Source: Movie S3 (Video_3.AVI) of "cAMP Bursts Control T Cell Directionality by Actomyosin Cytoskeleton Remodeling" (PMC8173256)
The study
The authors use live imaging of human CEM T cells, a lymphoblastic line, to study the signalling and cytoskeleton involved in the direction of chemokine-stimulated migration.

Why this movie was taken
To follow the stable actin network in a living cell over time. Untransfected-type example: cells were incubated for 1 h with SiRActin (a cell-permeable F-actin-binding dye), rinsed, then placed on glass coated with VCAM-1 and the chemokine CXCL12, so that newly polymerised actin is not labelled. Nuclei are stained with Hoechst. No drug treatment is mentioned. Left panel: transmitted light. Right panel: fluorescence overlay; the colour key is not given, but green is most likely SiRActin and blue Hoechst. Wide-field microscopy at 37°C, one image every 10 s; the printed clock (min:s) runs from 00:00 to 14:20. Scale bar 10 µm. More than one cell is in view; the caption describes one example cell without saying which.

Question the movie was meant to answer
Where is stable actin in the cell over time, and how does its distribution relate to cell shape and movement?

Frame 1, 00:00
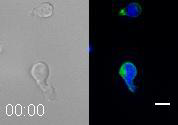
CEM T cells crawl by keeping two actin systems apart. CXCL12 acting through CXCR4 is known to drive Rac-dependent actin assembly at a thin leading edge, while VCAM-1 gives the integrin α4β1 something to grip. RhoA and myosin II contract the rear, often a uropod, and help bring the bulky nucleus forward. SiRActin loaded before plating should mark mainly older, long-lived filaments, so the movie asks whether these sit at the front, sides or rear as the cell moves. The dye derives from jasplakinolide and may itself stabilise filaments, and some could move onto new ones.

Both main cells are already polarised. The lower cell has a rounded body and a tapering extension; its Hoechst signal reaches into the neck, so the nucleus appears elongated there, while the faint, thin end beyond carries little label. Stable actin forms a dense cap on one flank of the body, beside the nucleus, with a weaker cortical rim. That unlabelled end is probably a protruding front built from new actin, but a retracting tail is possible. In the upper cell, stable actin concentrates in a narrow projection away from the round nucleus, possibly a uropod. Only movement will show which end leads.

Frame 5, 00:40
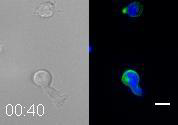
The lower cell is crawling thin end first, which settles the earlier question: the weakly labelled end is the front, not a retracting tail. In 40 s that end spreads and turns to one side while the round body follows by about 5 µm, roughly 8 µm/min. The front therefore probably grows from newly assembled, undyed actin, although its thinness also weakens any signal.

Stable actin travels with the body as a cap at the rear and side, and by 00:40 the rim around the back is brighter too. The nucleus is carried along with a lobe already in the neck: the share of Hoechst signal lying ahead of the body hardly changes, from about a quarter to slightly more, so little nuclear material passes through the neck in this interval. Myosin II contraction of the rear cortex and pulling from the adherent front could both be moving it.

The upper cell's body barely moves. Its stable-actin projection shortens into a compact knob while the surface roughens and small protrusions appear on the opposite side, consistent with a uropod, though not proof of one.

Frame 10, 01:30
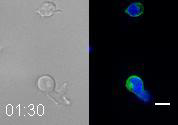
The lower cell keeps crawling, but its front is now dividing. The thin leading sheet fans out, then splits by 01:20 into two diverging arms, one along the original path and one swung to the side. This probably reflects competing sites of Rac-driven actin assembly, with retraction of the membrane between them. Neither arm carries visible SiRActin, which supports a front built mainly from newly assembled actin.

The body follows at about 5 µm/min with its stable-actin cap still at the rear and side, so this network persists while the front remodels within tens of seconds. Faint label along the neck dips around 01:10–01:20 and recovers by 01:30, so it shows no lasting change. The nucleus advances with the body and pushes slightly farther into the neck, where the share of Hoechst signal rises from about a quarter to about a third, but most of it still fills the body.

In the upper cell, the stable-actin knob fades within about 20 s while the projection persists and the opposite cortex brightens. Cortical flow or filament turnover could explain this, as could a focus change; the uropod reading is now weaker.

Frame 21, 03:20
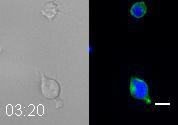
The lower cell has stopped advancing and may be reversing its front and rear. Its two arms resolve into one by 02:10, and the body moves about 4 µm before stalling near 02:20. Between 01:50 and 02:10 the Hoechst signal leaves the neck and the nucleus becomes compact within the body: the lobe's tip moves backward by about 2 µm while the rear edge still advances by about 1 µm, so the nuclear lobe recoils rather than simply being overtaken.

SiRActin appears in the emptied neck at 02:10, then condenses into a bright knob as the old front collapses to a ruffled stump by 03:20. Stable actin therefore gathers where protrusion is failing, probably through contraction or flow of older filaments, though dye transfer is possible. From 02:40 a thin projection grows from the opposite pole, labelled mainly at its base. It could be a new front or a tethered tail drawn out; movement must decide.

The flank cap persists throughout. The upper cell drifts about 2 µm, loses its side projection and keeps a more even stable-actin rim, suggesting no settled polarity.

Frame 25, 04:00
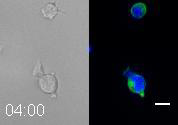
The lower cell has reversed its front and rear. The new projection is now a front rather than a tethered tail: it spreads into a thin sheet by 03:40, and the body follows it by about 4 µm in 40 s, close to its earlier speed. SiRActin at the projection's base fades as the sheet widens, leaving only a faint trace at its edge, which again suggests a front built mainly from new actin.

The collapsed old front has become the rear. Its stable-actin knob broadens into a wedge by 03:40 and is drawn in faster than the body advances, probably by myosin II contraction with loss of adhesion. The flank cap stays beside the nucleus, so it is not a fixed marker of the rear. By 04:00 faint Hoechst signal reaches the new front's base, possibly a nuclear lobe starting forward.

The upper cell stays put, its stable actin forming a crescent opposite an off-centre nucleus, an asymmetry that has not produced movement.

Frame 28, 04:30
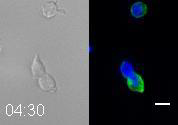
The lower cell is moving its nucleus through the neck into the new front, confirming that the faint Hoechst signal at 04:00 was a nuclear lobe starting forward. The lobe enlarges at each step, and by 04:30 the nucleus is a dumbbell, with a large forward part, a waist at the neck and a shrinking remainder behind. The front gains about 5 µm and widens while the rounded body shifts less than 1 µm, so the nucleus is being transferred through the cell rather than carried along with the body.

As the rear empties, the old stable-actin knob merges into the body, and SiRActin brightens along the opposite flank, joining the existing cap into a cup behind the neck. This arrangement fits myosin II contraction squeezing the nucleus forward, though pulling from the front remains possible. The cell's total SiRActin signal rises by about a fifth, so gathering of existing cortex cannot be the whole explanation; the departing nucleus no longer displacing labelled cytoplasm, further dye binding or a focus change could contribute. The front's edge carries only faint label.

The upper cell's body stays put while a thin side process with little SiRActin thickens.

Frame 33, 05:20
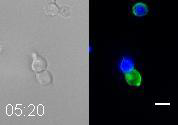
The lower cell has brought its nucleus ahead of the neck, splitting into a nuclear lobe in front and a nucleus-free rear rich in stable actin. The trailing Hoechst signal clears the rear by about 04:50, less than a minute after the lobe first appeared at the front's base, and the nucleus rounds up by 05:10 as the neck tightens to a sharp cleft. Meanwhile the front barely advances and its sheet collapses to a small nub, while the rear closes up by about 5 µm. Nuclear passage without front growth favours rear myosin II contraction, though static traction could still pull. In activated T cells crossing endothelium, myosin IIA is known to be needed to complete nuclear passage [PMC3777879].

SiRActin stays concentrated in the rear, brightest at its tip and beside the neck, and now fills the interior the nucleus has vacated. The nuclear lobe itself becomes almost label-free over its centre, with only a faint outline, so a little stable cortex extends forward.

The upper cell's side process spreads into a ruffled lobe with almost no SiRActin, and its nucleus shifts about 2 µm toward it while the stable-actin crescent evens into a rim.

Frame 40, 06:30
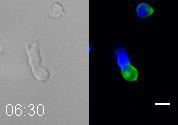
The lower cell has resumed crawling and is stretching its nucleus between the front and the neck. The nub regrows from about 05:40 into a broad, forked front that gains roughly 7 µm, while the stable-actin-rich rear follows by only about 4 µm. The nucleus narrows and lengthens: until 06:00 its trailing end hardly moves while its forward end advances about 4 µm, and Hoechst signal reoccupies the neck as its cleft opens and the rear closes around it. A nucleus drawn out from the front with its back held at the neck fits forward pulling or confinement in the narrow front better than rear squeezing alone. SiRActin stays in the rear, bright beside the neck and at the trailing tip, with only a faint line along one side of the nuclear lobe.

The upper cell's almost unlabelled lobe lengthens until about 06:00, and its nucleus elongates and follows by nearly 2 µm; the lobe then collapses within 20–30 s. SiRActin appears there at 06:10 and condenses into a cap as the cell rounds up. This repeats the lower cell's earlier front failure, strengthening the link between stable actin and retraction; contractile flow probably delivers it, though dye transfer remains possible.

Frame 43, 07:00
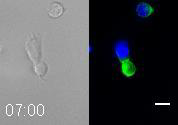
The lower cell clears its nucleus from the neck again, while its rear contracts and detaches. Between 06:30 and 06:50 the Hoechst signal moves forward and shortens into a plump lobe while the front edge hardly advances. The front then gains about 4 µm by 07:00, ending in fine finger-like protrusions. Nuclear advance before front growth, together with a smaller rear, swings the evidence back toward myosin II-driven squeezing. Elastic recoil of the stretched nucleus or traction from the attached front could also contribute.

The stable-actin-rich rear follows by about 3 µm and rounds up, trailing a thin retraction fibre by 06:50, probably membrane still held by α4β1–VCAM-1 contacts. SiRActin brightens along one flank and the rear edge, probably as existing cortex gathers into a smaller area, and label also lines the narrowed neck behind the nucleus. The front remains almost unlabelled.

The upper cell stays round and in place; its stable-actin cap loosens into a crescent with a small point, without a new front.

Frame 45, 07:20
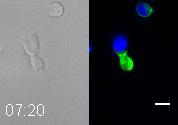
The lower cell now moves as a coordinated unit instead of alternating front growth with rear catch-up. Front, nucleus and rear each advance about 4 µm in 20 s, roughly 12 µm/min and faster than most earlier phases, while the thin retraction fibre disappears. Weaker rear adhesion, through release of α4β1–VCAM-1 contacts, probably removed a drag on the cell. With all parts moving together, this interval cannot separate rear squeezing from front traction.

The nucleus keeps its compact shape ahead of the neck, and SiRActin now flares from the rear through the neck into a collar against its back. Such a collar could, with myosin II, push the nucleus or stop it slipping backward, though it may simply be older cortex gathered behind it. Within the rear, the brightest label moves to the opposite flank, so the network persists while rearranging. The front stays almost unlabelled.

The upper cell remains round and stationary, with its stable-actin crescent and small point slightly dimmer.

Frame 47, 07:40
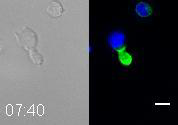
The lower cell keeps moving as one unit but is starting to turn. Its nucleus and rear each advance about 3–4 µm in 20 s, roughly 10 µm/min, while the front's tip gains only about 2 µm and a thin arm opens on one side by 07:40. The nucleus shifts toward that side and becomes rounder and broader. The arm probably reflects a new site of Rac-driven actin assembly, and like the earlier fronts it carries no visible SiRActin. A nucleus closing on a slower tip fits pushing from the rear, although a wider front could also simply give it room to relax.

The stable-actin collar persists as a cup against the back of the nucleus, travelling with it through the neck. This makes a chance gathering of cortex less likely, but does not show that the cup pushes. SiRActin evens out within the slightly smaller rear, so the flank patch was transient.

The upper cell stays round and nearly stationary; its stable-actin point flattens into a dim rim.

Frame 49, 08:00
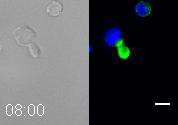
The lower cell's rear is catching up with a slowing front, so the cell shortens as it turns. The side arm and old tip merge by 07:50 into a broad lobe that rounds up by 08:00, probably as membrane and new actin fill the gap. The front's leading margin gains only about 1 µm, while the nucleus moves about 3 µm toward the arm's side and the rear about 4 µm. This again fits rear contraction by myosin II, although release of rear adhesions under tension would also close the distance.

The stable-actin cup shrinks into a compact plug at the neck, now touching one corner of the nucleus. Because the nucleus keeps moving without a cup spanning its back, the idea that the cup itself pushes is weaker. SiRActin remains strongest at the rear tip and edges, around a dimmer pocket that may contain cytoplasm or organelles. The front still shows almost none.

The upper cell stays round and in place, with a grainy stable-actin crescent.

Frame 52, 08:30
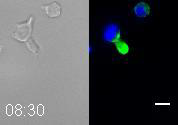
The lower cell is breaking up its broad front and restarting protrusion at separate corners. The rounded lobe becomes angular by 08:20, and one corner, on the side toward the upper cell, extends into a thin spike about 5 µm long by 08:30, while the opposite corner forms only a short point. Protrusion is probably restarting at competing actin-assembly sites, although a spike this thin could also be membrane left as the lobe's margin draws in around it. It carries no visible SiRActin.

The nucleus and rear each advance about 3 µm in 30 s, slower than before. The stable-actin plug opens again into a Y, with one arm along the nucleus's back and one up its spike-side flank. The cup therefore repeatedly reshapes rather than disappearing, but its return without faster nuclear movement gives no new support for pushing.

In the upper cell, an unlabelled pointed process emerges by 08:20 opposite the stable-actin crescent, and the body drifts about 1 µm that way, possibly the start of polarisation.

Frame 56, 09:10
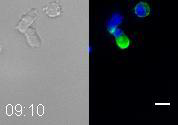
The lower cell has chosen the spike toward the upper cell as its new front and bends sharply to follow it. The spike thickens from 08:40 and its end gains about 5 µm by 09:10, while the opposite corner draws in, so it was a real protrusion rather than membrane left behind. It still carries no visible SiRActin.

The nucleus elongates into this front, then becomes bilobed from 09:00, with a waist at the bend and its trailing lobe in the neck. It stretches at both ends: the forward lobe advances about 2–3 µm, while after 08:50 the trailing end edges back by about 1–2 µm even as the rear closes in by about 4 µm. Lengthening both ways does not fit rear squeezing alone; pulling by the front, or pinching at the bend that displaces nuclear material to either side, could contribute.

The Y of stable actin breaks down by 08:50; label then concentrates at the bend's outer corner, beside the nuclear waist. Local contraction could help turn the cell and pinch the nucleus, but older cortex may simply bunch there.

The upper cell's short process faces the spike, but about 5 µm still separates them at 09:10. Its body remains in place, so polarisation has not followed.

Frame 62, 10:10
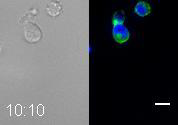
The lower cell's new front has failed and its nucleus has flowed back into the former rear. The front tip stops advancing and by 10:10 has shrunk to a ruffled stump with a small knob, while the rear pole still draws in about 3–4 µm. Hoechst signal drains steadily from the front lobe into the rear one, which fills and rounds the body, so the trailing lobe seen at 09:10 has become the main nucleus.

SiRActin brightens at the bend, stretches along the shrinking front's flank around 09:40, then condenses at the neck, with a faint rim around the stump by 10:10. As at 03:20, stable actin gathers where protrusion fails; with myosin II it could be squeezing the nucleus backward, though elastic recoil or loss of front adhesion would also fit. In the rear, label retreats to a rim and a pocket as the returning nucleus occupies the interior. A second polarity reversal is possible, but no new front has appeared.

The knob comes closest to the upper cell's small protrusions around 09:50, about 2–4 µm away, without a resolved contact. The upper cell then withdraws its short process and stays round.

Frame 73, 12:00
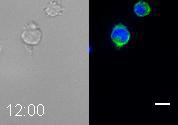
The lower cell is reversing polarity a second time, though its new front is unsteady. The failed front collapses by about 10:40 into a compact knob packed with stable actin, while the nucleus sits rounded in the body. This fits contraction gathering older filaments, although dye transfer remains possible.

From about 10:40 a thin projection grows from the opposite pole, reaching roughly 8–9 µm and spreading at its tip by 11:40, with SiRActin only near its base. By 12:00 the body has moved about 3 µm toward it while the tip stays put, so much of its shortening is the body catching up. The tip has also thinned, so it may be failing.

After 11:20 the knob disperses into a faint cap on a ruffled old pole, while stable actin brightens at the projection's base. Unlike the 04:00 reversal, where base label faded as the sheet widened, label gathers here, perhaps through cortical flow or local contraction; focus could contribute.

The upper cell grows small surface protrusions without moving, and its stable actin shifts toward one flank.

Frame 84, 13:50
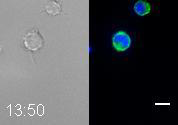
The lower cell's second reversal is stalling: it keeps its new direction but builds no spreading front. The projection loses its spread tip by 12:20 and stays a short, bare thread until about 13:10, then lengthens, so that by 13:50 it reaches about 8 µm from the body with its end roughly 6 µm beyond its 12:00 position. Because the thread lengthens ahead of the body, it is probably filopodium-like rather than membrane simply left behind. The body moves about 1 µm by 12:10 and halts for about a minute; between 13:10 and 13:50 it shifts nearly 3 µm, close to 4 µm/min. Thread growth and movement thus resume together, which suggests renewed but weak traction, although one need not cause the other.

Stable actin is brightest at the projection's base around 12:10–12:30, then dims and shifts to one side. A small bulge forms there around 13:00–13:30, faintly labelled unlike the earlier broad fronts, and is absorbed by 13:50. It could be a contraction-driven bleb or a brief ruffle. SiRActin ends as a near-complete rim, thicker at both poles, around a round nucleus, consistent with weakened polarity. The old pole ruffles again, then shrinks to a point.

The upper cell stays round and in place, its stable-actin crescent persisting opposite the off-centre nucleus.

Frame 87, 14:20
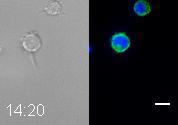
The lower cell is strengthening its thread but has not turned it into a crawling front, so the second reversal remains stalled as the movie ends. The thread's visible tip moves about 4 µm farther out between 13:50 and 14:00, then holds, while its shaft thickens by 14:20 to give a process about 11 µm long. Bundling of new actin or entry of membrane could thicken it, although better focus could also make it look longer and stouter. It carries no visible SiRActin, and the body creeps only about 1 µm, suggesting little traction.

Stable actin persists as a rim thickened at both poles, including a patch between the nucleus and the thread's base that dims slightly. Small ruffles remain at the old pole. Over the whole movie, stable actin stays mainly in the body and rear cortex, gathers where protrusions fail, and is sparse in advancing fronts; whether it steers the cell or follows its contraction remains open.

The upper cell stays round and in place, its crescent dimmer.

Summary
CEM T cells on VCAM-1 and CXCL12 crawl by building a thin, probably Rac-driven front while a contractile rear follows. The lower cell first crawled thin end first (00:00–02:20), with stable actin in a flank cap on its body. Its front then failed, its nuclear lobe recoiled from the neck, and by 04:00 the cell had reversed, with a new front at the opposite pole. From 04:00 to about 07:00 the nucleus passed forward through a narrow neck in stages, leaving a rear rich in SiRActin. The cell then moved fastest as a unit, at about 10–12 µm/min near 07:20, before turning sharply by 09:10. That front collapsed, and the nucleus flowed back into the former rear by 10:10. A second reversal began at about 10:40 but stalled; at 14:20 the cell was nearly round with a thin, unlabelled process. The upper cell kept an uneven stable cortex, formed brief protrusions and shifted only about 7 µm at most, nearly 4 µm of it toward one lobe before that lobe collapsed. Rear contraction by myosin II is inferred throughout; neither myosin nor force was measured in this movie.

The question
The movie answers this partly. Stable actin's location is fairly clear: it lies mainly in the cortex of the body and rear and is sparse in advancing fronts, most plainly at 07:20–08:30. Thinness alone cannot explain this, because the front compartment holding the bulky nucleus is then almost free of label, whereas the same nucleus inside the body had been overlain by it. Later work from the same laboratory also describes stable actin as restricted to the back of polarised CEM cells [PMC12457651]. It is not fixed to the rear, however: it forms a flank cap beside the nucleus during reversal (04:00), patches at the neck and bend, and a near-complete rim as the cell rounds and stalls (14:20). It also gathers in collapsing fronts (03:20, 10:40). Whether it steers, contracts or is simply carried along remains open. Focus and total signal vary, very faint cortex may fall below the display range, jasplakinolide-based dyes can stabilise filaments [PMC12684325], dye may redistribute, and only one cell migrates well.

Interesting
First, the nucleus crosses the neck both ways, forward at 04:00–05:20 and backward at about 09:00–10:10. Its position may follow changing pressure or traction rather than fixed polarity. The movement is clear, its cause is not: some steps occur without front growth (04:30–05:00, 06:30–06:50), favouring squeezing, while at 05:30–06:00 the nucleus is drawn out forward with its back held. Myosin IIA is needed for T cells to complete nuclear passage across endothelium [PMC3777879]. Imaging myosin II and the nuclear envelope, with blebbistatin or traction force microscopy, could separate squeezing from pulling.

Second, SiRActin accumulates where protrusions collapse, in the lower cell by 03:20 and 10:40 and in the upper cell at 06:10. Older filaments may flow there, or dye may transfer to newer ones. In the study's companion movie, MyH9-GFP and SiRActin gather together in a protrusion as it collapses, making a contractile origin more plausible here, though still untested. Another companion movie shows a collapsing protrusion gathering SiRActin while its caption reports a cAMP increase, so cAMP is one candidate trigger that this movie cannot report. I am moderately confident of the link with collapse. Photoconvertible actin and a second, expressed actin probe would test delivery.

Third, the lower cell's front failed after coming within about 5 µm of the upper cell (09:10), closing to about 2–4 µm from its small protrusions by 09:50, and the cell later reversed away. Contact repulsion is possible, but no contact is resolved and the first reversal lacked a nearby neighbour, so confidence is low. Comparing reversal rates of isolated and paired cells would test it.

